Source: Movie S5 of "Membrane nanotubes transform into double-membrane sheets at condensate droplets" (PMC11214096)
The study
The authors use giant unilamellar lipid vesicles, with no cells or proteins, filled with a dextran/PEG polymer solution. Stepwise osmotic deflation makes the solution separate into PEG-rich and dextran-rich phases, and excess membrane forms thin nanotubes that protrude into the vesicle and can adhere to the liquid-liquid interface. They study the shapes these membranes take.

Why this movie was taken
It follows over time one place where nanotubes meet, which the authors call a nanotube knot. It is a single-panel 2D STED (super-resolution) xy time series. The only label is the membrane lipid dye ATTO-647N-DOPE; the black-red-yellow-white colours appear to show its intensity, not different markers. The field is about 4 × 4 µm (80 × 80 pixels, 50 nm each); scale bar 1 µm. There are 85 frames, played at 15 frames per second; the real interval between frames is not given. The exact lipid mixture and deflation step for this vesicle are not stated.

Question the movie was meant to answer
How do the nanotubes at this site move relative to one another, and does their arrangement change over time?

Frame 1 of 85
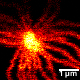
The system is a lipid membrane working without cells, proteins or a cytoskeleton, so only lipid mechanics, wetting and thermal motion can shape it. Osmotic deflation takes water out of the vesicle, which leaves more membrane than the shrunken volume needs and separates the enclosed polymers into PEG-rich and dextran-rich phases. The spare membrane is stored as nanotubes pointing into the vesicle, a shape that in related vesicles is stabilised by spontaneous curvature, probably from unequal polymer adsorption on the two leaflets. Tubes that adhere to the liquid-liquid interface are held in a nearly flat layer, where they can slide, bend and meet.

Here a dozen or so tubes converge on a knot. ATTO-647N-DOPE reports the amount of membrane, and it is densest in a core roughly 1 µm across, so many tube segments must be packed or stacked there. Discrete, gently curved tubes leave the core on most sides, and two of them approach again farther out, enclosing a gap. The tubes on one side are faint and diffuse, probably because they lie out of the focal plane or fluctuate during the scan.

One frame cannot tell whether the tubes are fused into a junction, entangled or merely crossing; how they move relative to one another should help decide.

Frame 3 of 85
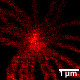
The tubes have shifted sideways while the knot stays together, so their free stretches are mobile even though they still meet in one place. Below the core, the gaps and tubes change position from one frame to the next. The two tubes that approached each other farther out have also rearranged, and the gap between them no longer has the same outline. The dense core persists, displaced by about 0.2 µm. With no motors present, thermal bending and sliding along the interface are the likely cause, perhaps with some drift of the whole vesicle.

ATTO-647N-DOPE signal falls by more than half around the core and lower tubes by the second frame, yet the upper arms that were barely visible in frame 1 become brighter and clearer. Bleaching would have dimmed every tube, so the interface has probably shifted or tilted relative to the focal plane, a change that seems to begin near the end of the first scan. Bleaching may add to it. Either way, the dimming does not show that membrane left or that the knot loosened.

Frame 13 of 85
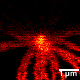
The knot holds together while the free tubes keep swinging and regrouping around it. The gaps below the core open, shift and close between frames. By frame 13 the tubes there form a few broad strands, the widest about 0.6 µm across, probably two or more tubes lying side by side. Since the spacing was still changing, this looks more like thermal sliding than fusion, though these frames cannot exclude a fused core. The core sits about 0.3 to 0.4 µm from its frame-3 position, so the whole knot may also be drifting with the interface.

ATTO-647N-DOPE signal fades almost completely by frame 11, then returns above its frame-3 level, but only from the core downward. Membrane is unlikely to vanish and return like this, and bleached dye would not recover so abruptly; the interface probably left the focal plane and was refocused partway through the scan, so the dark upper part does not mean tubes were lost there.

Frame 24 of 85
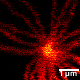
The knot behaves as a persistent meeting point whose arms stay mobile. With the interface back in focus by frame 15, well over a dozen tubes radiate from it on nearly all sides, confirming that the dark upper half in frame 13 was not tube loss. The broad strands below the core resolve into several narrower tubes by frames 17 to 20, then crowd together again. Above and to the right of the core, neighbouring tubes also spread apart and draw back together near their bases. Such reversible grouping supports tubes lying side by side, with thermal bending and sliding changing their spacing, rather than lasting fusion along their lengths.

The core moves about 0.5 µm, partly followed by its arms, so some of this is probably drift. Its densest part goes from elongated to more compact by frame 24, which suggests that packed segments are shifting or tilting inside, although focus and scan-time motion could contribute. Individual tubes cannot be traced through the core, so fusion or entanglement there remains unresolved.

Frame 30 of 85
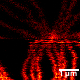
The knot persists through frame 29 as a stable meeting point, with its core wandering by only about 0.2 to 0.3 µm while the arms keep regrouping. Above and to the right of the core, tubes that are clearly separate in frame 26 crowd into one broad strand by frame 27, then spread apart again by frame 28. The tubes below the core likewise separate in frames 25 and 26 and blur together in frame 27. Repeated pairing and parting again favours loose side-by-side contact with thermal bending and sliding over lasting fusion along the arms.

The knot does not come apart in frame 30: the abrupt horizontal break, after dimming in frames 28 and 29, most likely records a mid-scan shift or refocus, as in frame 13. Below the break, about six sharper, brighter tubes show gaps up to roughly 0.6 µm, and a dense membrane patch appears at the lower left, probably newly brought into view. The core is cut off, so its internal arrangement cannot be judged here.

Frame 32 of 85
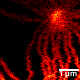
The tubes below the knot slide sideways relative to one another while the knot holds its place, the clearest sign so far of relative motion rather than shared drift. Between frames 31 and 32 the core moves only about 0.1 µm. Over the same step, tubes beneath it appear to swing by about 0.3 µm, closing the broad gap that divided them into two groups and widening the space beside the outermost tube. That tube also bends more sharply near its lower end. Neighbours crowd together farther down but remain separate nearer the core, probably through thermal bending and sliding along the interface, though tube identities are uncertain between frames.

The core is intact in frame 31 but lies about 1.5 µm from its frame-29 position, almost all in one direction, which fits a shift of the vesicle or stage during the frame-30 scan. The lower-left membrane "patch" now resolves into separate tubes, so it was probably a crowded group. Connections inside the core remain unresolved.

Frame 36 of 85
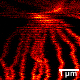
The knot stays a fixed meeting point through frame 35, its core wandering by only about 0.2 µm, while its arms keep sliding along the interface and regrouping. Beneath the core, two tubes that are separate in frame 34 crowd into one strand about 0.4 µm wide by frame 35. The outermost tube on the open side loses its sharp bend, then draws close to its neighbour farther out. Such neighbour-by-neighbour changes point to relative motion, probably thermal bending and sliding, not shared drift.

In frame 36 the core is smeared sideways across successive scan lines and the arms below sit up to about 1 µm over. This resembles the frame-30 break: a fast jolt of the vesicle or stage during the scan, so the smear is not the knot unravelling. The arms below are more widely spread, and a broad strand splits into narrower tubes farther out, but identities cannot be carried across the jolt. Whether the tubes are joined inside the core remains unresolved.

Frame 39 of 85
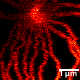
The knot comes through the frame-36 jolt intact, with its core moving only about 0.1 µm between frames 37 and 39. This supports reading the smear as a scan-time disturbance. With the core nearly still, the arms clearly move relative to one another. The broad strand beneath the core separates into individual tubes by frame 38, so it was a side-by-side group. To the right of the core, two tubes merge visually in frame 38 and lie about 0.4 µm apart again in frame 39.

Two arms on the lower right swing together until they run as one strand for roughly 1 µm, while staying apart nearer the core. Their inner neighbour moves the other way, roughly doubling the intervening gap, and meets the next tube at one point before diverging. Thermal bending and sliding along the interface probably drive these opposing motions. That point could be a touch, a crossing or a junction, and connections inside the core remain unresolved.

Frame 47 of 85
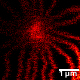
The knot persists while its arms pair and part again, so their side-by-side contacts are reversible. The two lower-right arms that ran as one strand in frame 39 are separate in frame 40, rejoin into a broad strand in frames 42 and 43, then peel apart by frame 46 and remain distinct over most of their length in frame 47. Thermal bending and sliding probably drive this; lasting fusion along the arms would not reopen so readily. The point where two neighbouring tubes met in frame 39 has also opened by frame 40, favouring a touch or a transient crossing over a fixed junction there. Two other tubes beneath the core meet in frame 42 and enclose a gap, but they cannot be followed through the jagged scan of frame 43.

The core shifts by about 0.5 µm between frames 43 and 44, apparently with its arms. Because the tubes become jagged in the last scan lines of frame 43, this is probably another jolt like those of frames 30 and 36. A second shift of about 0.4 µm between frames 46 and 47 could be drift. The core's ATTO-647N-DOPE signal weakens, probably through defocus or bleaching, and its internal connections remain unresolved.

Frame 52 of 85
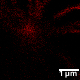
The arms keep touching and separating while the knot persists through frame 51. In frame 48 the arm to the right of the core bends down and meets the outer of the two lower-right arms in an X-shaped contact, which has opened by frame 49. Such quick reversal argues for a touch or crossing over a fixed junction there. The lower-right pair is widely spaced in frame 49, draws together in frame 50, and by frame 51 merges visually farther out while still enclosing a gap near the core. The core moves only about 0.1 to 0.2 µm per step, so drift alone cannot explain these changes; thermal bending and sliding probably can.

In frame 52 the arms below the core nearly vanish while one upper-right arm stays sharp, so the interface has probably moved or tilted out of focus, with no evidence of tube loss. The core's ATTO-647N-DOPE signal recovered in frame 48, so its weakening in frame 47 was not mainly bleaching.

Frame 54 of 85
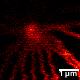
The knot and its arms persist through a focus excursion, so frame 53 shows no collapse of the network. The membrane signal almost vanishes there, apart from faint traces at the core and of tubes along the lower edge. By frame 54 the core is back within about 0.2 µm of its earlier position, with at least five separate arms beneath it. In frame 52 the upper-right arm was sharp and the lower ones dim; now the reverse holds, as expected if the interface is tilted or curved and has shifted through the focal plane. The bright return of ATTO-647N-DOPE argues against bleaching as the main cause.

The lower-right pair now runs as a strand about 0.5 µm wide, with a faint seam suggesting two tubes lying side by side, not one fused tube. The arm to the right of the core appears to fork; this could be two tubes diverging or a true junction. Regrouping during the dark interval went unseen, and connections inside the core remain unresolved.

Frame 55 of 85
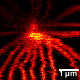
The knot has come through the focus excursion with its arms still separate, and more than a dozen now radiate from it as the interface returns to focus. The lower-right strand resolves into two tubes about 0.3 µm apart that converge only near the core, so the faint seam in frame 54 did mark side-by-side tubes. To the right of the core, the apparent fork is replaced by two tubes with no visible branch point, which favours diverging neighbours over a true junction there.

Below the core, one tube bends sharply toward its neighbour, seems to meet it about 1.5 µm out, then turns away. This could be a brief touch, adhesion or a crossing. The inner lower-right tube also kinks, through bending or movement during the scan. The brighter, sideways-elongated core lies roughly 0.3 to 0.4 µm from its previous position, but refocusing prevents a clear reading of internal rearrangement, and its connections remain unresolved.

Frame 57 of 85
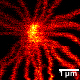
The knot returns to full focus with arms on nearly all sides, so none of the changes in frames 53 to 55 require tube loss. Its dense core now extends about 1 µm toward the upper arms, so the sideways elongation in frame 55 was probably partial focus, not internal rearrangement.

Between frames 56 and 57 the core moves only about 0.1 µm while the arms shift relative to one another. The lower-right pair spreads from about 0.3 µm apart in frame 55 to 0.5 to 0.6 µm. The far end of an arm to the right of the core swings toward them by about 0.5 µm over two steps. The contact with the bent tube below the core has gone by frame 56, favouring a touch or crossing over fusion.

The tube just inward of the lower-right pair carries a small side piece of membrane in frame 56, about 0.3 µm across and fainter than the tube, where a faint strip reached toward its inner neighbour in frame 55. It could be a short side bud or branch, or part of another tube dipping into focus.

Two tubes beneath the core run close together near it in frame 56, but in frame 57 they separate there and crowd together farther out. Their contact thus seems able to shift along their length, probably through thermal bending and sliding, though identities are uncertain. Connections inside the core remain unresolved.

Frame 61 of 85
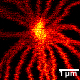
The knot stays intact while its arms keep exchanging neighbours, so contacts between tubes look transient even though the meeting point lasts. The lower-right pair closes to a narrow seam in frame 58. It diverges farther out in frame 59, encloses a gap beside a kinked inner tube in frame 60, and is separate almost to the core by frame 61. The outer tube of this pair now meets the arm to the right of the core in an X-shaped contact about 1.5 µm out, which could be a touch, crossing or junction.

Below the core, tubes that meet around small gaps in frame 59 mostly part in frame 60, then crowd again. The core shifts only about 0.3 µm overall, so drift cannot explain these opposing motions; thermal bending and sliding probably can.

The densest core membrane looks partly two-lobed in frame 59 and more continuous by frame 60, hinting that packed segments shift inside, although focus and scan-time motion could contribute. Its internal connections remain unresolved.

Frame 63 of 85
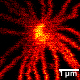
The arms keep trading partners around a lasting knot. The X-shaped contact between the outer lower-right tube and the arm to the right of the core opens by frame 62, leaving two separate tubes, so it was probably a touch or crossing. By frame 63 the outer tube has apparently swung the other way to join its inner neighbour in a strand about 0.5 µm wide, too broad for one of the neighbouring single tubes. The inner tube had seemed to branch from the next arm near the core in frame 62, but the two are separate farther in by frame 63.

Beneath the core, crowded tubes spread until two lie about 0.5 µm apart. The small side piece of membrane noted in frame 56, seen again in frame 58, lies between them in frame 63, beside the outer of the two. Its return in the same neighbourhood makes a chance snapshot of one moving tube less likely, and favours a short side bud or branch, or a loop dipping into focus. Because the core shifts only 0.1 to 0.2 µm, thermal bending and sliding remain the likely cause of the regrouping. The core again looks uneven and partly two-lobed, consistent with internal shifting, but its connections stay unresolved.

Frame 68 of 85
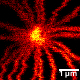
The free tubes keep remodelling their contacts much faster than the knot changes, so its arms behave like loosely adhering neighbours around a more stable centre. The lower-right pair runs as one tight strand in frames 64 and 65. By frame 66 it encloses a gap near the core but is joined farther out. In frame 67 it is open farther out, and in frame 68 it meets only about midway, diverging on both sides. A contact that moves along the tubes favours side-by-side touching or crossing over a fixed junction.

To the right, the lower of two arms swings upward by about 0.6 µm at its far end. It seems to join its neighbour near the core in frame 64, but by frame 68 they run separately, about 0.3 µm apart. The core shifts only about 0.2 to 0.3 µm, so thermal bending and sliding, not drift alone, probably drive this.

The side piece of membrane below the core appears again in frame 65, now farther out along the same tube, and in frame 66 seems to reach the neighbouring tube. If it is one structure, it can move along the interface with its tube, but its attachment cannot be resolved.

The dense core keeps its upper lobe and lower-right extension throughout, giving little new support for the internal shifting I suggested earlier. Its connections remain unresolved.

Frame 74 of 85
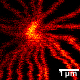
The arms keep exchanging neighbours while the knot persists. The two arms to the right of the core touch and appear to fork more than 1 µm out in frames 70 and 71. In frame 72 the upper one lies closer to the arm above it, and by frame 74 the lower one bends sharply toward the lower-right pair, so the fork was probably side-by-side contact.

That pair meets midway in frame 69, forms a broad strand in frame 70, separates along much of its length by frame 72, and then draws close again. An upper-right arm drifts upward through frame 73, then apparently swings back by about 0.5 µm in one step. The core shifts only about 0.3 µm overall, so these independent motions fit thermal bending and sliding.

The densest membrane changes from compact to elongated, then to a crescent leaning toward the upper-right arm. This modestly revives internal shifting, although focus could contribute. Connections inside remain unresolved.

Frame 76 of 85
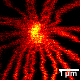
The arms redistribute around a knot that holds together. In frame 74 a gap about 1.4 µm wide, measured between tube centres, separated the tubes beneath the core from the lower-right pair; by frame 75 no gap there exceeds about 0.7 µm, because arms have spread in from both sides. One tube from the group beneath the core apparently keeps swinging across and lies near the lower-right arms by frame 76. The lower-right pair, drawn close in frame 74, parts in frame 75, when its outer tube is kinked. By frame 76 that tube is nearly straight and lies about 0.5 µm from its inner neighbour farther out, though they still merge visually near the core.

Meanwhile, the far end of the arm above them swings upward by about 0.4 to 0.5 µm in one step. It now appears to fork from the arm above it, probably through side-by-side contact, as with earlier forks. The upper-right arm develops a sharp bend by frame 76, through flexing or movement during the scan. The core shifts only about 0.2 µm, so thermal bending and sliding remain likelier than drift alone.

The crescent of dense membrane is already more compact in frame 75, then elongates again. Such quick changes could reflect shifting segments or focus; internal connections remain unresolved.

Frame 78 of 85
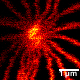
The arms spread apart around a nearly stationary knot, showing again that their contacts are temporary. The apparent fork to the right of the core opens by frame 77, and its two arms stay separate in frame 78, so it was side-by-side contact. Above the core, two broad strands likewise resolve into four tubes. The sharp bend in the upper-right arm relaxes within a step, as expected from flexing or scan-time motion, and by frame 78 that arm approaches its neighbour.

Below, the inner tube of the lower-right pair touches the next tube in at one point in frame 77, then parts from it. Farther inward, a tube apparently swings away to join a crowded group, leaving a gap approaching 1 µm. The core moves only about 0.1 µm, so thermal bending and sliding, not drift, probably drive this.

The dense core narrows to a slanted streak with a fainter lower lobe, perhaps a few packed segments coming into focus; its internal connections remain unresolved.

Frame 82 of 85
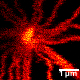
The arms switch partners around a lasting knot, so one tube can pair with neighbours on either side in turn. The inner lower-right tube first crowds against the next tube inward, forming one strand near the core by frame 80 that still forks farther out. All three tubes are separate in frame 81. By frame 82 the inner tube has joined its outer neighbour in a strand about 0.5 to 0.6 µm wide, consistent with two tubes side by side. Leaving one partner intact before pairing with another argues against fusion at these contacts.

To the right of the core, an arm swings up by about 0.3 µm at its far end and reverses its curvature, while the two arms above it come together and now appear to fork about 2 µm out, which could be touch, crossing or junction. The core shifts about 0.3 µm the other way, so drift contributes, but the opposing motions still favour thermal bending and sliding. Its dense streak broadens, then becomes an oval, leaving internal connections unresolved.

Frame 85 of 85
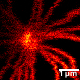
The arms are still changing partners as the movie ends, while the knot remains their common meeting point. The broad lower-right strand opens first near the core in frame 83, where its outer tube kinks around a gap. The gap lengthens in frame 84, and by frame 85 the outer tube bows away, about 0.4 to 0.5 µm from its partner. That inner tube now crowds against the next tube inward near the core, diverging farther out. To the right of the core, the apparent fork opens by frame 83, so it was contact or crossing; by frame 85 another appears lower down, still ambiguous.

The core shifts only about 0.2 µm, so thermal bending and sliding remain the likely drivers. Its dense membrane contracts, then spreads into a streak with a lower-right extension, perhaps through internal shifting or focus. Over the movie, the arms' reversible contacts argue against lasting fusion along them, but whether tubes are fused, entangled or stacked inside the core remains unresolved.

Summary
Osmotic deflation leaves this cell- and protein-free vesicle with spare membrane, stored as nanotubes. Where they adhere to the liquid-liquid interface, they probably remain mobile within a nearly flat layer. Here a dozen or more tubes meet at one knot, whose dense ATTO-647N-DOPE core persists from frame 1 to 85 (real interval unknown).

The arms repeatedly swing, pair and part. Tubes below the core regroup in frames 13-29 and slide relative to one another in frames 31-32. The lower-right pair joins and reopens in frames 39-47, then repeatedly in frames 55-68. In frames 74-77 a wide gap beside the lower-right pair closes and another opens next to it. In frames 80-85, the pair's inner tube joins neighbours on either side in turn. Thermal bending and sliding are the likely drivers, since no motors are present.

The dimming after frame 1, which deepens to frames 11-12, and the dim frames 28-29 and 52-54 probably reflect focus changes: signal later returns, and by frame 60 the field average again matches frame 1. Scan breaks in frames 30 and 36, with core jumps of about 1.5 and 1.2 µm, and probably a smaller one at frame 43 (0.5 µm), look like vesicle or stage shifts. The knot is recognisable after each, so none shows tube loss.

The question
The movie answers this partly. It shows clearly that the nanotubes move relative to one another and that their arrangement changes: neighbours swing in opposing directions, touch, separate and switch partners around a lasting knot. The best evidence comes from frames 31-32, 37-39, 56-57, 61-63, 74-77 and 80-85, when the core moves less than the arms or in a different direction. Shared drift therefore cannot explain everything. Reopening contacts argue against lasting fusion along the arms.

The movie does not show whether tubes inside the core are fused, entangled or stacked. Tube identities are uncertain between some frames, and without the frame interval no speeds can be given.

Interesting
1. Contacts along the arms are brief, but the core lasts. A bundle-like knot in the paper's Movie S6 likewise keeps its core while its arms move, and an xz view in Movie S8 shows a knot roughly 1 µm deep, so stacking probably adds to the brightness. Junctions or entanglement might hold the core together. Photoactivating lipid in one arm and following its spread could test connectivity.

2. Paired tubes open and close from different points (frames 66-68 and 83-85), like a loose zipper. This could mean weak adhesion or only crowding on the interface. I am fairly sure of the reversibility, not of any attraction. Faster imaging could compare spacings and contact lifetimes with simulations of non-attracting tubes, at different interfacial tensions.

3. Arms seem to redistribute around the core. The gap beside the lower-right pair reaches about 1.4 µm in frame 74 and closes in frames 75-76; a gap nearer the axis below the core then opens in frame 77 and is about 1 µm wide in frames 82-85. A tube apparently changed groups in between. Gaps this wide also come and go earlier (frames 39-44), so this may be ordinary fluctuation, and arm bases blur together. Sparse labelling of individual tubes, if achievable, with refocused 3D tracking could test whether bases slide around the core.

4. A small side piece of membrane, about 0.3 µm across, recurs beside one tube below the core (frames 55-56, 58, 63 and 65-66). It may be a short bud or branch, a tube end, or a loop dipping into focus; I am fairly sure of the recurrence, less sure that it is one structure. A fast z-stack there would tell these apart.

